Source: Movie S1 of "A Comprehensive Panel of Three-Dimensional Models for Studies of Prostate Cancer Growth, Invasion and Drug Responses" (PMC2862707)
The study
The authors grow 29 normal, non-transformed and cancer prostate cell lines in three-dimensional culture, compare the shapes of the multicellular structures they form and their gene expression with flat cultures, and test drugs on them.

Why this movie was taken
It follows one human prostate cancer line, PC-3, by live imaging. In the miniaturized cultures, cells are embedded between two layers of Matrigel, a laminin-rich extracellular matrix gel, and medium is changed every second day. No drug is mentioned for this movie. It is a single grey transmitted-light view, apparently phase contrast from an Incucyte live-cell imager, with no fluorescent marker. The caption gives 1 image per hour and a start around day 8 after seeding; the printed clock runs from day 0, 0:00 to day 6, 18:20, so its zero may not be seeding, and the true frame interval is uncertain. The objective is not stated for this movie and there is no scale bar.

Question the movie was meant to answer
What do PC-3 cells and the structures they form in Matrigel look like over several days, and does their shape or behaviour change?

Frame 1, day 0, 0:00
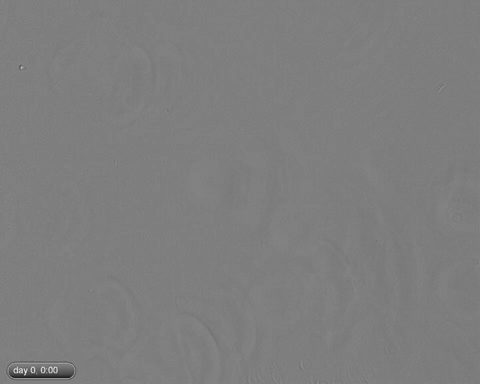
PC-3 cells, a human prostate cancer line derived from a bone metastasis, are growing here between two layers of Matrigel, a gel rich in laminin and collagen IV. In such gels, epithelial cells bind laminin through integrins, and scattered cells can divide into clonal, multicellular spheroids. Cadherin junctions and cortical tension keep a spheroid compact, and normal-like prostate cells can also deposit a basement membrane and polarize around a lumen. PC-3 cells have lost PTEN and functional p53, and many stocks lack alpha-catenin, which links cadherins to actin, so their cohesion and growth control are expected to be weak. The movie asks whether their structures stay round and merely enlarge, or whether cells change shape and invade the matrix, which would require protrusions, traction and probably matrix proteolysis.

At clock zero, no cell borders, lumens or invasive processes can be resolved. The culture shows only faint, broad arcs and partial rings, some overlapping, and a few tiny refractile specks that could be small cells or debris. The rings are probably defocused halos of rounded cells or spheroids at other depths in the gel, so the near-empty look does not mean cells are absent. Neither cell number nor spheroid size can be judged yet, and the clock's zero may not be seeding.

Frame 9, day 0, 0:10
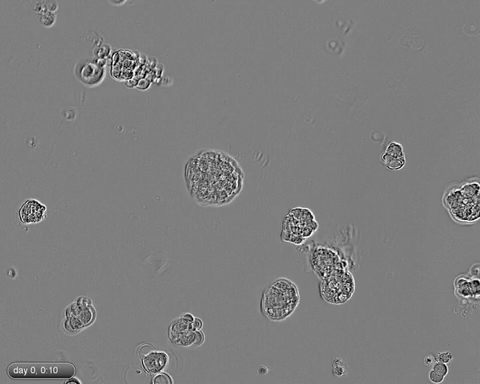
The PC-3 cells have already built multicellular structures. They cannot have formed in ten clock minutes, so their sudden appearance is a change of focus, which supports the earlier reading of the rings as defocused halos. Colonies of this size need several rounds of division, consistent with a start around day 8 after seeding.

The colonies differ in size and cohesion. The largest is a nearly round, smooth-edged spheroid, whose cells are probably held together by enough adhesion and cortical tension to minimize its surface. Smaller colonies are lobed, with individual cells bulging outward, and one near the top is a loose, grape-like cluster, as expected if junctions are weak, though dying, blebbing cells could look similar. Differences in founding time, division rate or survival could explain the range of sizes.

Two spheroids touch across a narrow neck, either joining or overlapping in depth. Blurred material beside them is ambiguous. No colony shows clear invasive strands, and no lumen can be confirmed.

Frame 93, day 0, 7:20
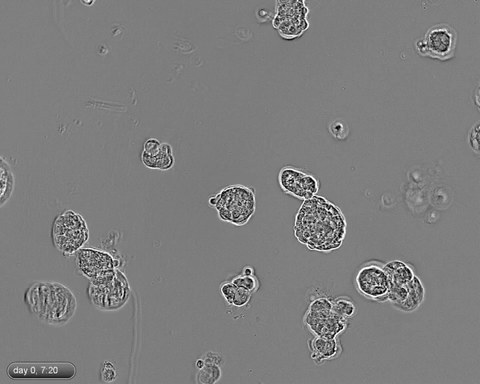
The PC-3 colonies are reshaping faster than they grow: over about seven hours their cells rearrange, with no clear gain in colony size. The field was re-framed early on, so the touching spheroids and their neighbours are the same colonies now seen nearer the opposite edge, and the large neck-joined pair is newly in view, not newly formed.

The lobed colony left of that pair has rounded into a compact body with one small cell or bleb still protruding. A small cluster above it passes from round through a crescent to three lobes. In the lower colony, a round satellite becomes ragged and elongated, then rounds up again, while a lobe bulges from the opposite end. Actomyosin contractility working against weak, remodelling junctions probably drives this, though turning in the gel or division could contribute.

The large spheroid keeps its narrow contact without merging, so its cohesion outweighs any drive to fuse so far. The satellite's change is reversible, and no sustained invasive strand appears.

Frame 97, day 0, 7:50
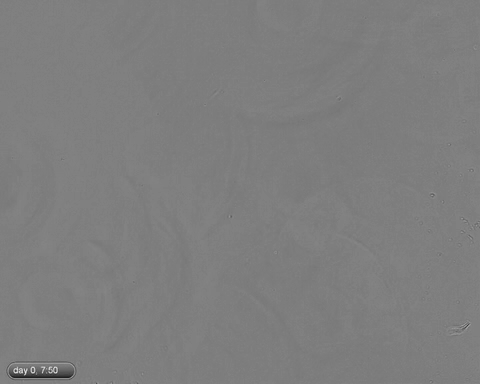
The PC-3 colonies cannot be followed across this half hour, because the focal plane has moved away from them, and nothing here indicates that they died, dispersed or detached. Every colony loses its cell outlines at once, whereas the reshaping seen so far took hours and differed from colony to colony. Several of the faint rings are centred roughly where colonies sat before, including the spheroid at the lower left and the colonies at the top and left edges. That strengthens the earlier reading of such rings as defocused halos and suggests the structures are still held in place by the gel.

The sharp specks and the short, elongated object near the right edge lie at another depth. They could be debris, a mark on the plastic, or a few cells outside the colony layer, so the elongated shape is not evidence of invasion. Growth, cohesion and the fate of the neck-joined pair cannot be judged here.

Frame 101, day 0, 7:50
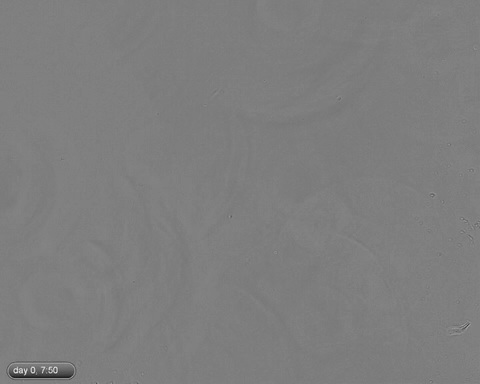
The PC-3 colonies show no change here, and none should be expected: the clock still reads day 0, 7:50, and the faint rings, specks and elongated object all keep their positions. This is most likely the same out-of-focus exposure repeated, so it adds no time in which cells could divide, rearrange or move. The stillness therefore cannot be read as a pause in the reshaping seen over the previous seven hours, nor as evidence that the colonies are stable or the elongated object is inert.

The colonies are probably still suspended in the Matrigel above or below this plane, but the rings alone cannot show whether they are alive. Whether the neck-joined pair merges, or the ragged satellite sends out a lasting protrusion, can only be judged once the colony layer is back in focus.

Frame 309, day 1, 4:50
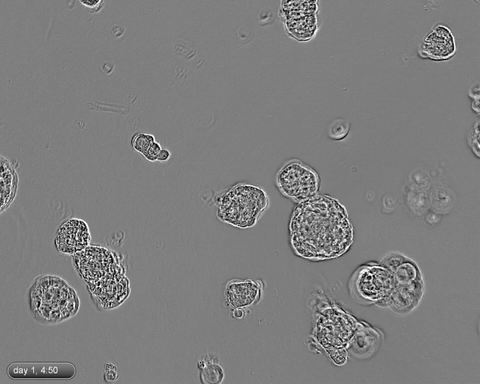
The PC-3 colonies are alive and growing while they remodel, and their return to focus confirms that the empty views were a focus loss. Over the next 20 hours or so, the largest spheroid widens steadily by 15-20% and stays round, probably through proliferation, though flattening or cell swelling could add to it. Its partner rounds up, but the neck between them persists.

Cohesion is increasing elsewhere. A loose group of rounded cells below the compact colony stays scattered for hours, then gathers into one body within about half a day, probably as contacts strengthen and cortical tension pulls cells together. The compact colony takes back its protruding cell, and the two-lobed colony at the left loses much of its waist.

The lowest colony differs: a side bulge spreads into a veil-like extension, then becomes a blurred, rounded lobe. This suggests cells moving out of the focal plane, but no thin invasive strand is established.

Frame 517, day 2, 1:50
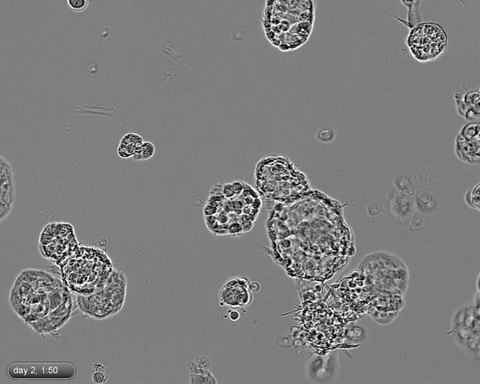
The PC-3 colonies begin switching from rounded growth to invasion. Until about day 1, 13:50 the large spheroid stays smooth-edged; by 15:20 it bears short spikes, which multiply and lengthen afterwards. The focal plane jumps at 13:50, but the edge is still smooth just after the jump, so the spikes are probably new growth rather than revealed by focus. The lowest colony changes most, sending out thin processes in several directions, some reaching toward the large spheroid and the neighbouring pair until the gap between them is bridged. Actin-rich protrusions pulling on laminin through integrins, probably with proteolysis, would explain this. In the same culture system, PC-3 spheroids are reported to turn invasive spontaneously after 6-8 days (PMC4014501).

Growth continues too: the large spheroid widens by about a third. As a sphere that would more than double its volume in 21 hours, so spreading, a shifted focal plane or a fluid-filled centre probably adds to proliferation. Its contact with its partner broadens, and the lower-left spheroid meets its neighbours.

Invasion is uneven. Several small colonies stay rounded, while spindle-shaped processes now join the upper-right colony to material beyond the field, their origin unclear.

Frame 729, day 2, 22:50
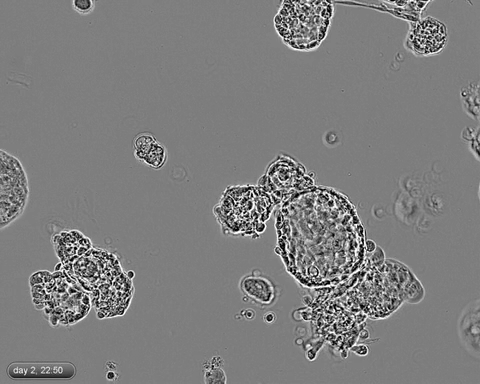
The PC-3 colonies extend their invasive processes, then pull most of them back, so the switch to invasion is at least partly reversible. Until 16:50, processes lengthen and multiply on the lowest colony, and spikes stand on the compact colony and the lower-left group. At 17:20, half an hour later, many are already short or gone, and by 19:20 rounded cells bulge where they stood. Surface marks or debris, in view since day 0, disappear in that same half hour and do not return, so the culture was probably handled, most likely for a medium change. Cooling, fresh serum or a jolt could then have weakened adhesion or raised actomyosin contractility. A focus shift contributes, but cannot by itself explain the rounded cells that persist afterwards.

Some contacts survive. A strand from the upper-right group reaches the top spheroid by about 12:20 and persists, probably held by cell contacts or adhesion to matrix. The compact colony now touches the pair, and the lower-left colonies pack closer. The large spheroid widens by about 14% until 16:50, then loses about 4% in the half hour of retraction and regains a smoother edge, as contraction or the focus shift would produce.

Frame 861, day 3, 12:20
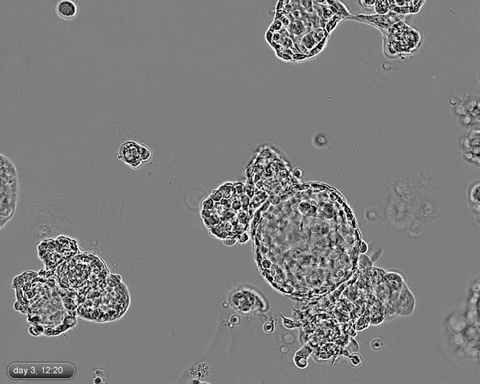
The PC-3 colonies resume growth while rebuilding only some of their protrusions. The largest spheroid widens steadily by 15-20% yet stays smooth, with a thin rim of cells around a paler, finer-textured interior. As a sphere it would gain over half its volume in 13.5 hours, probably too much for division alone, so spreading or fluid accumulation may contribute. PC-3 spheroids sectioned in other Matrigel cultures were hollow and mostly one cell thick (PMC2364090), so a fluid-filled lumen is a reasonable guess here; still, cells out of focus could look the same, and the pale centre does not establish it.

Cohesion and traction now act together. The partner draws into a cone with a broad base against the large spheroid, and the lower-left colonies pack closer while keeping their boundaries. At the upper right, the strands consolidate into a thicker bridge; the top spheroid is pulled into a corner there and the small colony moves nearer, suggesting actomyosin tension.

Invasion remains limited and cell-specific. A pointed process persists on the lowest colony from about 5:50, and a nearby isolated cell becomes pointed. Another lone cell appears with a thin tail by 1:20, then rounds up; its detachment was not seen.

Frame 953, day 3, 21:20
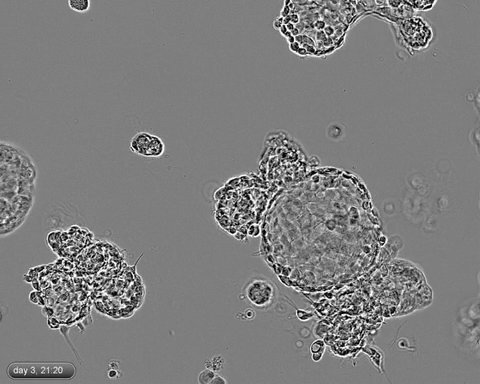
The PC-3 colonies start a second round of protrusion, so the earlier retraction did not end their invasive capacity. On the lowest colony, edge cells sharpen into spindles and thin processes lengthen over several hours; by 21:20 a long-tailed cell points away from its lower edge, and a previously round cell nearby bears a thin tail. The lower-left group joins in at about the same time: a fine process leaves its lower edge by about 15:30 and lengthens until about 19:20, after which its base thickens into a wedge, probably as a cell body moves into it. A separate spike rises from its upper right side by 20:50. Actin-driven extension with integrin grip on the matrix probably underlies this, but no multicellular strand leaves the colonies here.

Growth and cohesion continue alongside. The large spheroid widens by roughly 10%, which as a sphere means about a third more volume in nine hours; proliferation could supply much of this. Its rim stays continuous, with only a few fine bristles emerging late on its left side. The small colony below its left side rounds up, probably through cortical tension. The upper-right bridge persists. A tailed lone cell near the lowest colony is lost from view by 16:50, having rejoined it or left focus.

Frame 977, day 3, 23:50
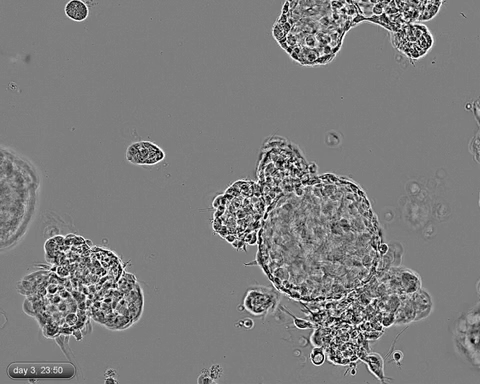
The PC-3 colonies keep their second round of protrusion in balance: cells extend and withdraw processes within hours, with no net spread. On the lowest colony, the two tailed edge cells hold their positions and a long, thin process beside it persists. The nearby lone cell rounds up and loses most of its tail. In the lower-left group, the spike on the upper right side shortens within about an hour, while the longer lower process remains, with a cell-sized wedge at its base. Adhesion to matrix probably stabilizes some processes while contractility retracts others.

The large spheroid gains only a few percent in width, too little to separate from noise, but its left bristle becomes a distinct spike by 22:20 and lasts. The small colony below it turns angular again within an hour or so, probably through uneven cortical contraction or early protrusion. Meanwhile, the two-lobed colony at upper left loses its cleft and becomes a compact oval. Stronger cell contacts could do this, but the colony has switched between lobed and compact outlines before, so fluctuating contractility is as likely.

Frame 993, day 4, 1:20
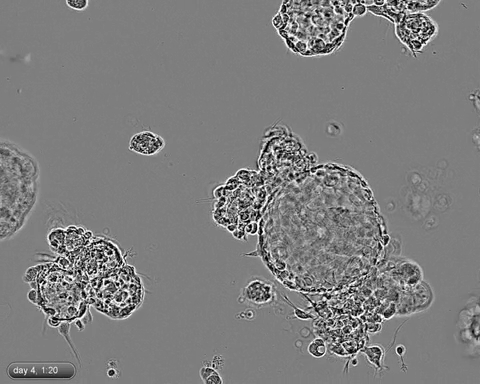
The PC-3 colonies continue to exchange protrusions without spreading, but individual cells change shape within an hour. The tailed cell at the lower edge of the lowest colony broadens into a triangle with several thin processes, and the lone cell beside it again shows a distinct tail. Competing actin-rich protrusions gripping the matrix probably explain the multipolar shape. In the lower-left group, the long process keeps its wedge-shaped base, so a cell body probably stays there without advancing along it. The large spheroid's left spike persists while its size barely changes.

The upper-left oval becomes lobed again by 0:20, turns lumpy, then compacts with small corners. Its cleft was lost only for an hour or two, which fits remodelling junctions under fluctuating contractility better than a lasting gain in adhesion. The small colony at the upper right tapers to a point, and a rounded cell appears on the bridge; mitotic rounding, detachment or a focus change could explain it.

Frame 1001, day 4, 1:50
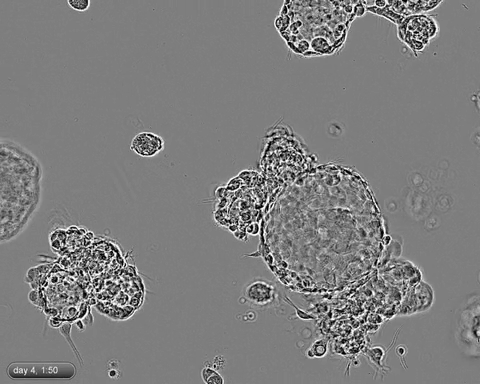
The PC-3 colonies neither spread nor grow measurably in this half hour; only cells at their edges change, which fits the continuing balance of extension and retraction. At the lower-left edge of the lowest colony, a cell that was round becomes pear-shaped, with a small point or bleb facing away from the colony. Local actin-driven protrusion or a weakening of cortical tension could do this; so could a cell respreading after division, though no division is seen. The neighbouring triangular cell keeps several thin processes, so its multipolar shape is not momentary.

The rounded cell on the upper-right bridge looks smaller and flatter, with no pair of daughters, so mitotic rounding remains unproven. A dark spindle between the large spheroid and the lowest colony is no longer seen, but focus has shifted: cells in the right-hand lobe sharpen while the small colony blurs. Its loss, and the altered long process beside the lone cell, therefore cannot be called retraction.

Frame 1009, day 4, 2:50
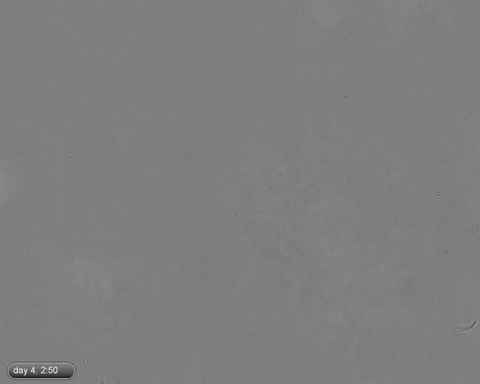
The PC-3 colonies probably keep their slow exchange of protrusions, but only the first half hour can be read, because at 2:50 every colony vanishes at once. Pale patches remain near the left-edge spheroid, the lower-left group and the top spheroid, so focus loss fits better than death or detachment.

Through 2:20 the large spheroid holds its size, continuous rim and left spike, while the lower-left group's long process persists. The isolated upper-left colony becomes rounder within half an hour, probably as cortical contractility outweighs local protrusion. The pear-shaped edge cell of the lowest colony stays pear-shaped, and the spindle cell at that colony's upper-left edge keeps its body and thin process, so the polarity of both outlasts a single exposure.

An elongated object resembling the one at day 0, 7:50 reappears near the right edge; its persistence over four days favours debris or a mark on the plastic over a migrating cell.

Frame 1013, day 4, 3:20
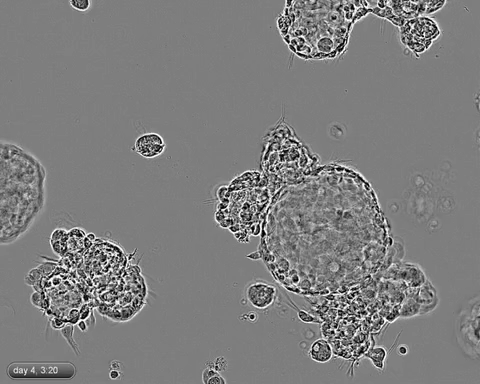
The PC-3 colonies return intact, with the same neighbours and contacts, so the blank view was a focus loss rather than death or detachment. Only about an hour separates this from the last readable view, and cells still both extend and withdraw.

Extension appears on both sides of the gap above the large spheroid. The apex of its cone-shaped partner now bears a longer pair of fine processes pointing toward the top spheroid, whose lower edge also carries fine filaments. The large spheroid keeps its size and continuous cell rim, and its left spike now resolves as a small, wedge-shaped cell outside that rim, tip pointing into the gel. This suggests a single cell pushing outward, probably by actin-driven protrusion with integrin grip, though sharper focus may simply reveal its body. The spindle cell beside the lowest colony keeps long, thin processes.

Other cells look less polarized. The lower-left group's wedge-based process is shorter, the pear-shaped edge cell is now nearly round, and the lone cell nearby is round without a clear tail. Contractile retraction would explain these, but the withdrawal itself was not seen. No multicellular strand is invading.

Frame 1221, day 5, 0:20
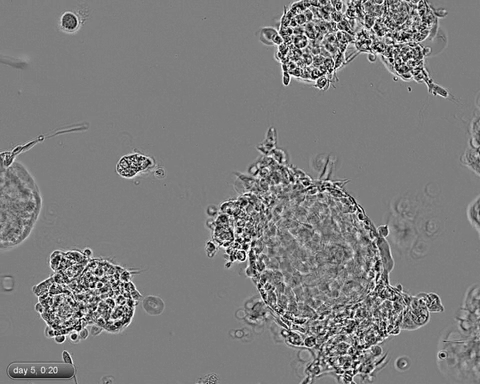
The PC-3 colonies now move beyond single spikes: some send spindle cells into the gel in file, before many protrusions again withdraw. From about 10:20 the small upper-right colony grows a branched strand, and by 11:50 one emerges beside the left-edge spheroid. The cone-shaped partner extends toward the top spheroid, its thin tip closely approaching that spheroid's downward spindle by 12:50 and staying there for hours. Leading cells probably pull on matrix while followers use the same path.

A second retraction starts abruptly at 18:20, half an hour after the last spiky view. Spikes on the lower-left group are replaced by rounded cells at once; the partner's process lets go by 19:50 and one branch of the upper-right strand is gone by about 20:20. This comes 49 clock hours after the earlier retraction and with a sudden shift of the whole field, strengthening the medium-change explanation without proving it. Recovery can be quick: the left-edge strand collapses into rounded cells by 18:20, then extends again as a long, beaded process by 23:20. A spindle cell now lies separate below the lower-left group, apparently detached.

The large spheroid barely widens, but its left boundary blurs into the compact colony, suggesting merging or altered focus.

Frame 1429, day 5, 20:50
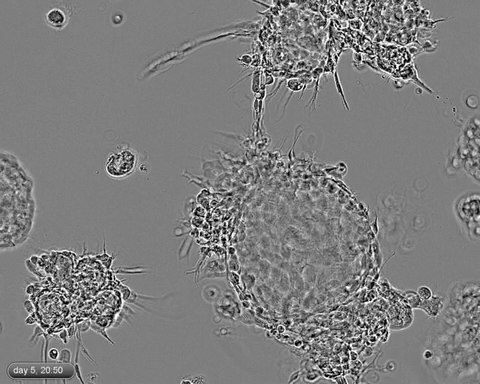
The PC-3 colonies enter a third round of protrusion, and this one links spheroids through files of cells. The partner's upper process lengthens from about 3:20 across the same gap it spanned before the retraction; a process from above meets it by 7:50, and a spindle cell sits midway by about 10:20. The connection looks continuous by 13:50 and is a file of several cells by 20:50. Leading cells probably pulled matrix into an aligned path that others followed. The top spheroid also sends a process into open gel that stays short until about 15:20, then grows quickly into a long, curved, probably multicellular strand.

Single cells travel too. A thin process from the left-edge spheroid reaches toward the lower-left group by 14:20, and a spindle cell then moves along that line to lie beside the group by 20:50. A file entering from beyond the field splits by 13:50, and its cells round up. The left-edge strand shortens by about 8:20, leaving a lone rounded cell. The separate spindle below the lower-left group rounds up.

Spikes return on the lower-left group and compact colony, so retraction left motility intact. The large spheroid widens roughly 10%. Its rim beside the compact colony is distinct again, so focus, not merging, probably explains the earlier blurring.

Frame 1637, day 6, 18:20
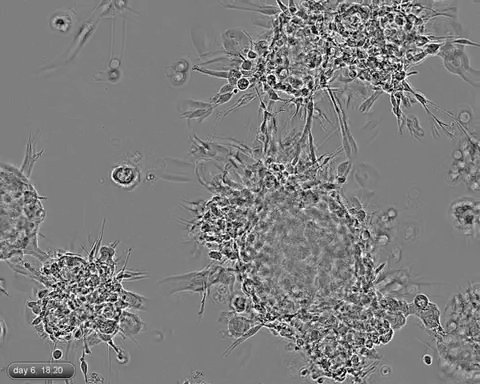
The PC-3 colonies now knit into a network as invasion becomes collective and bidirectional. A cell hanging from the top spheroid on a stalk at 7:50 is followed by a strand spanning to the large spheroid's partner by about 14:50. Beside it, a process lengthens from the start and by 7:50 meets a rounded cell at the large spheroid's edge, which then becomes elongated or teardrop-shaped, pointing back. Processes also link the left-edge spheroid and lower-left group from about 1:20, thickening into a bridge by 7:50. Reciprocal traction probably aligns matrix between colonies, guiding cells across; chemical attraction is possible.

Not every strand lasts: the curved one forks by 1:50, close to a long process from a lone cell, turns beaded by 14:50 and is then lost, through retraction, break-up or focus change. The isolated colony stays compact, so invasiveness remains uneven.

The large spheroid stops widening and narrows by roughly 10% as its rim blurs; outward migration, compaction or focus could explain this. No shared retraction occurs, but the movie ends 48 clock hours after the last one, just as the next would be due.

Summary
PC-3 colonies grow in Matrigel as cohesive multicellular bodies, and their edge cells later become invasive. Contractility and cell contacts probably favour rounding, while actin-driven protrusion and integrin grip favour spreading; no molecule was imaged. Multicellular colonies were present by day 0, 0:10. Until about day 1, 13:50 they mainly enlarged, rounded and gathered loose cells. Spikes were visible on the large spheroid by day 1, 15:20 and multiplied through day 2, 16:50; at 17:20 many were suddenly short or gone. Single-cell protrusion returned from about day 3, 15:00, and strands followed on day 4, from about 10:20. A second sudden retraction began on day 4, 18:20, but protrusions recovered within hours. Files of cells then joined neighbouring spheroids, and by day 6, 18:20 most visible colonies bristled with spindle cells, several linked by strands. The large spheroid roughly tripled in diameter by day 5, then stopped widening and narrowed about 10% as its rim blurred. Blank views (day 0, 0:00 and 7:50; day 4, 2:50 and 16:20) were focus losses, since intact colonies were seen afterwards.

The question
The movie answers clearly that PC-3 structures change shape and behaviour: compact, mostly smooth-edged spheroids become spiky, invasive colonies joined by multicellular strands. Day 0, 0:10 shows the early form, day 3, 21:20 a smooth-rimmed spheroid beside spindle-edged neighbours, and day 6, 18:20 the invasive network. The change is reversible and uneven between colonies. It agrees with the reported spontaneous switch of PC-3 spheroids from hollow, rounded to invasive forms after 6-8 days in this culture system (PMC4014501).

It answers only partly how this happens. One unlabelled focal plane cannot establish lumens, polarity, proteolysis, division rates or true volume, and apparent growth may include spreading, fluid filling or focus shifts. With one field, an uncertain clock origin, exposures that step by 30 clock minutes against the caption's one per hour, and no scale bar, typical timing and speed remain unknown.

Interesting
First, several colonies retracted protrusions together at day 2, 17:20 and again from day 4, 18:20, 49 clock hours apart. Each began within half an hour and with a disturbance of the whole view: surface marks vanished for good the first time, and the field jumped the second. That matches medium changes every second day. I am confident of the retractions, fairly confident that handling triggered them, and unsure whether cooling, fresh serum or a jolt was the cause. Logged exchanges, mock handling, and warmed or serum-free medium would separate these. ROCK inhibition would test contractility, though ROCK inhibitors themselves increase motility in these cultures (PMC4014501).

Second, neighbouring spheroids extended cells toward each other before bridging, and one gap was spanned twice: nearly closed on day 4, lost in the retraction, then bridged on day 5. Traction-aligned matrix or chemical attraction could guide the cells, but chance meeting is possible. I am confident of the bridges, unsure of guidance. Matrix imaging, laser cuts between colonies and comparison of strand angles with random expectation would separate these.

Third, a small isolated colony stayed compact to day 6, 18:20 while larger neighbours invaded. Size, crowding, clonal differences or reduced viability could explain this. With one colony, confidence is low. Plating sorted clones at controlled sizes and spacings, with viability dyes, would test it.

